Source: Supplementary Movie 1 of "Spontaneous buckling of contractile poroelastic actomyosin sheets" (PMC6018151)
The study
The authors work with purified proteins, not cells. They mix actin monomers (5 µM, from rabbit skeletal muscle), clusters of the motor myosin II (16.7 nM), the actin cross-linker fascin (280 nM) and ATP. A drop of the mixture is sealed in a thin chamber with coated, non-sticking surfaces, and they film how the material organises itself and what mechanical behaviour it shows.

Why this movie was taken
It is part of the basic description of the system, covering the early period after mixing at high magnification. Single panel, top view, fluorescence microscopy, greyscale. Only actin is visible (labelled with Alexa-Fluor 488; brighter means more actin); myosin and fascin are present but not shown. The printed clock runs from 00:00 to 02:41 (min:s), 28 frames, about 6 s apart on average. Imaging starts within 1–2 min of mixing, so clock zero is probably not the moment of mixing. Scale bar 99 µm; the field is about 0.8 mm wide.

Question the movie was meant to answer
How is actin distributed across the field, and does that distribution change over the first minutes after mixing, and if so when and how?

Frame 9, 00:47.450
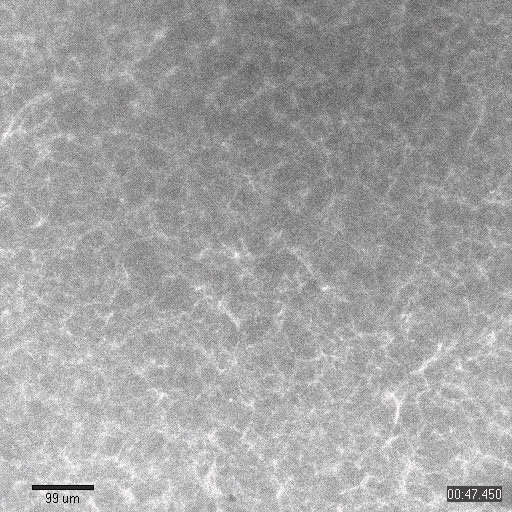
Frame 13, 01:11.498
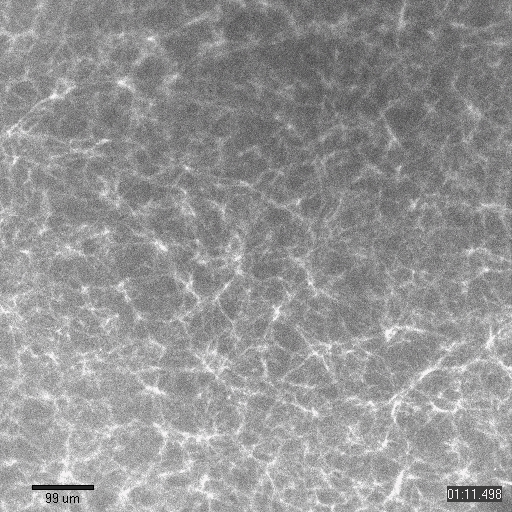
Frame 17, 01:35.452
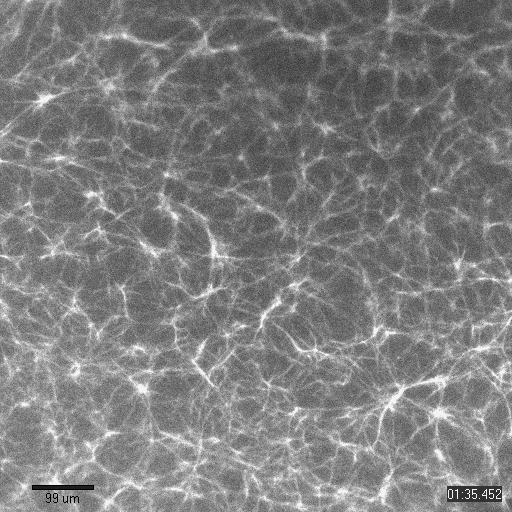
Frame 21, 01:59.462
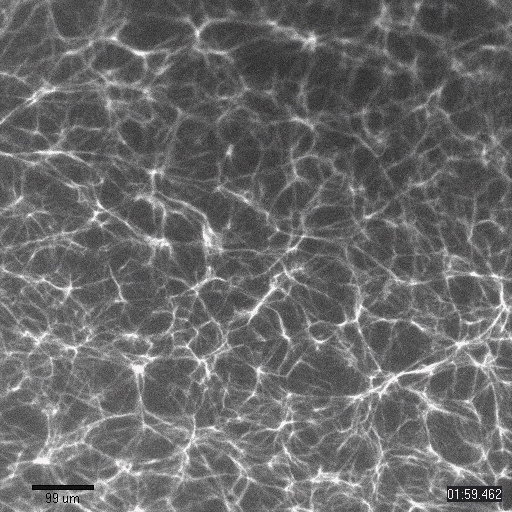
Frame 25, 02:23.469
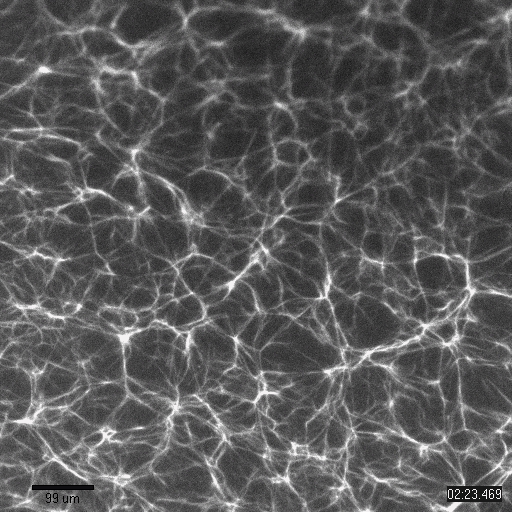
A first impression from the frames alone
Shrinkage of the mesh appears only as bundles link into long continuous paths. Seen: bundles and junctions sharpen for over a minute with unchanged spacing. The area between junctions then begins to fall at about 01:30-01:40, while bright paths grow from rarely over 100 µm to several hundred. Known: actomyosin gels need enough connectivity to contract over long distances. Inference: the field may show a crossing from local gathering to force transmission. A delayed rise in motor engagement or polymer mass would give the same timing, and dim links may exist earlier.

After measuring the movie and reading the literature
Actin mesh sharpens first, then shrinks
A purified actin-myosin mesh sharpens for about a minute and a half at nearly constant area and then shrinks, but its bright paths lengthen both before and during the shrinkage, so the movie cannot show that the linking of bundles sets off the contraction.

The tests that would decide this finding cannot be run here: no movie varies fascin or myosin, cuts a bundle, or images this gel in depth. What follows is timing only.

Purified actin, myosin and fascin turn from haze into a bundle mesh that contracts. The delayed shrinkage is real in 2 of 2 gels that could be tracked. In the main movie, net area changes by no more than about 1% for 90 s while local contrast triples, then falls by about 16% by frame 25. Onset lies at 80-95 s depending on the fit. A synthetic 1% shrink was recovered at 4 of 4 frames. In Movie 2, sustained shrinkage starts at about 139-145 s.

The coupling to linking is undecided. Bright-path length grows nearly exponentially from the first frames with no break at onset, and in Movie 2 it is roughly level from before onset. That speaks against a linking step. Noise-matched controls cut the other way in part: at the most inclusive threshold, growth just before onset is only improved visibility, while true lengthening accompanies shrinkage; at the strictest threshold no such acceleration appears. Lengthening during shrinkage can be its result as easily as its cause. Late bundle routes are already brighter than background well before onset, against near-zero mirrored controls, but average brightness does not prove unbroken links.

In 1 of 2 gels, two frame pairs at 74-84 s show field-wide shear at nearly constant area before shrinkage; it then stops. Movie 2 gives only a stretch close to its noise. I infer possible early continuity; fluid flow would look the same. The reader's refutation test, coupling before 01:00, was not met.

The source paper already gives the essential account for this gel: an interconnected network in phase two, then contraction requiring stable bundles connected by motor clusters, starting at the edge. Matching Fig. 1b puts clock zero near 200 s, so its stated onset of 308 s is clock 108 s, 13-18 s after PIV detects shrinkage. Vertical contraction came first in another gel and could lengthen paths in projection. Earlier fascin-gel papers cite a critical-connectivity model and report coordinated motion over hundreds of microns without contraction.

Conclusion: sharpening followed by delayed shrinkage is confirmed and already reported. Whether linking triggers it cannot be told from this movie; a threshold is neither shown nor excluded.

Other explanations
1. Connectivity threshold crossed at 01:30-01:40, about 0.25. For: noise-corrected lengthening from frame 16 to 22 at the 20% threshold; the authors state connection is required. Against: no break at onset, no acceleration at the 12% threshold, largest jump follows onset, Movie 2 level before onset. Lengthening can be a result of contraction. A load-bearing threshold need not be visible.
2. Gradual rise in motor stress or polymer mass alone, about 0.2. For: rate ramps over 30 s; the paper says motors coarsen in phase one and polymerisation may overlap. Untested: myosin is not shown in this movie.
3. Vertical contraction bringing bundles into view and lengthening paths in projection: about 0.3 as a contributor, not exclusive of the others. For: z-contraction comes first in another gel. Not measured in this gel.
4. Visibility as the source of apparent path growth before onset: established contributor. It accounts for all growth over frames 12-16 at the 20% threshold, less at stricter thresholds.
5. Shrinkage as an artefact of drift, focus or rescaling: under 0.03. Drift does not change area, images were locally normalised, and the synthetic control passed.

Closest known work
Nearest: PMC6018151 (source; opened, key sections). Same gel and same order: connected bundles, then contraction. It does not, in what I read, plot path length against strain.
PMC3388086 (opened, passages): actin/fascin/myosin bundles form, are rearranged and contract at sufficient crosslinker; cites a model where a gel contracts 'after exceeding a critical connectivity'. Same idea; differs in dose and droplet geometry, no path tracking.
PMC3162599 (opened, passages): dilute actin/fascin/myosin, structures hundreds of microns apart move together without macroscopic contraction, and connectivity is 'higher than can be seen'. Same as coherent motion without area loss; differs in that it never contracts.
PMC9119625 (opened, passages): theory of connectivity and rigidity percolation; no comparable movie.
PMC11043346 (opened; no match for percolation, connectivity or onset).
PMC5067607 (search abstract only): boundaries steer contraction of active gels.
Alvarado et al. on critically connected gels: recalled, not found by search, not read.
Left as new: only the PIV timing and the one brief shear before shrinkage.

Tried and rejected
Largest-cluster share and maximum extent: unstable (515 um at frame 14, then 251-298 um at frames 15-18), so weighted extent was used. Quadrant divergence to find a contraction front: too noisy before onset. Movie 2 at 5 s steps lost tracking after 150 s and was repeated at 2.7 s. Main-movie pairs 25-28: tracking lost. First mirrored-null run gave no output, rerun in a check. The same-frame mirror null of a check does not test tracking bias and was replaced. Phase-randomised control in a check was truncated and is not used. My first draft said noise explained under half of the early path deficit and called the linking idea 'not supported'; rechecking a check showed noise explains more before onset, and that some true growth accompanies shrinkage, so the verdict is now 'cannot tell'.

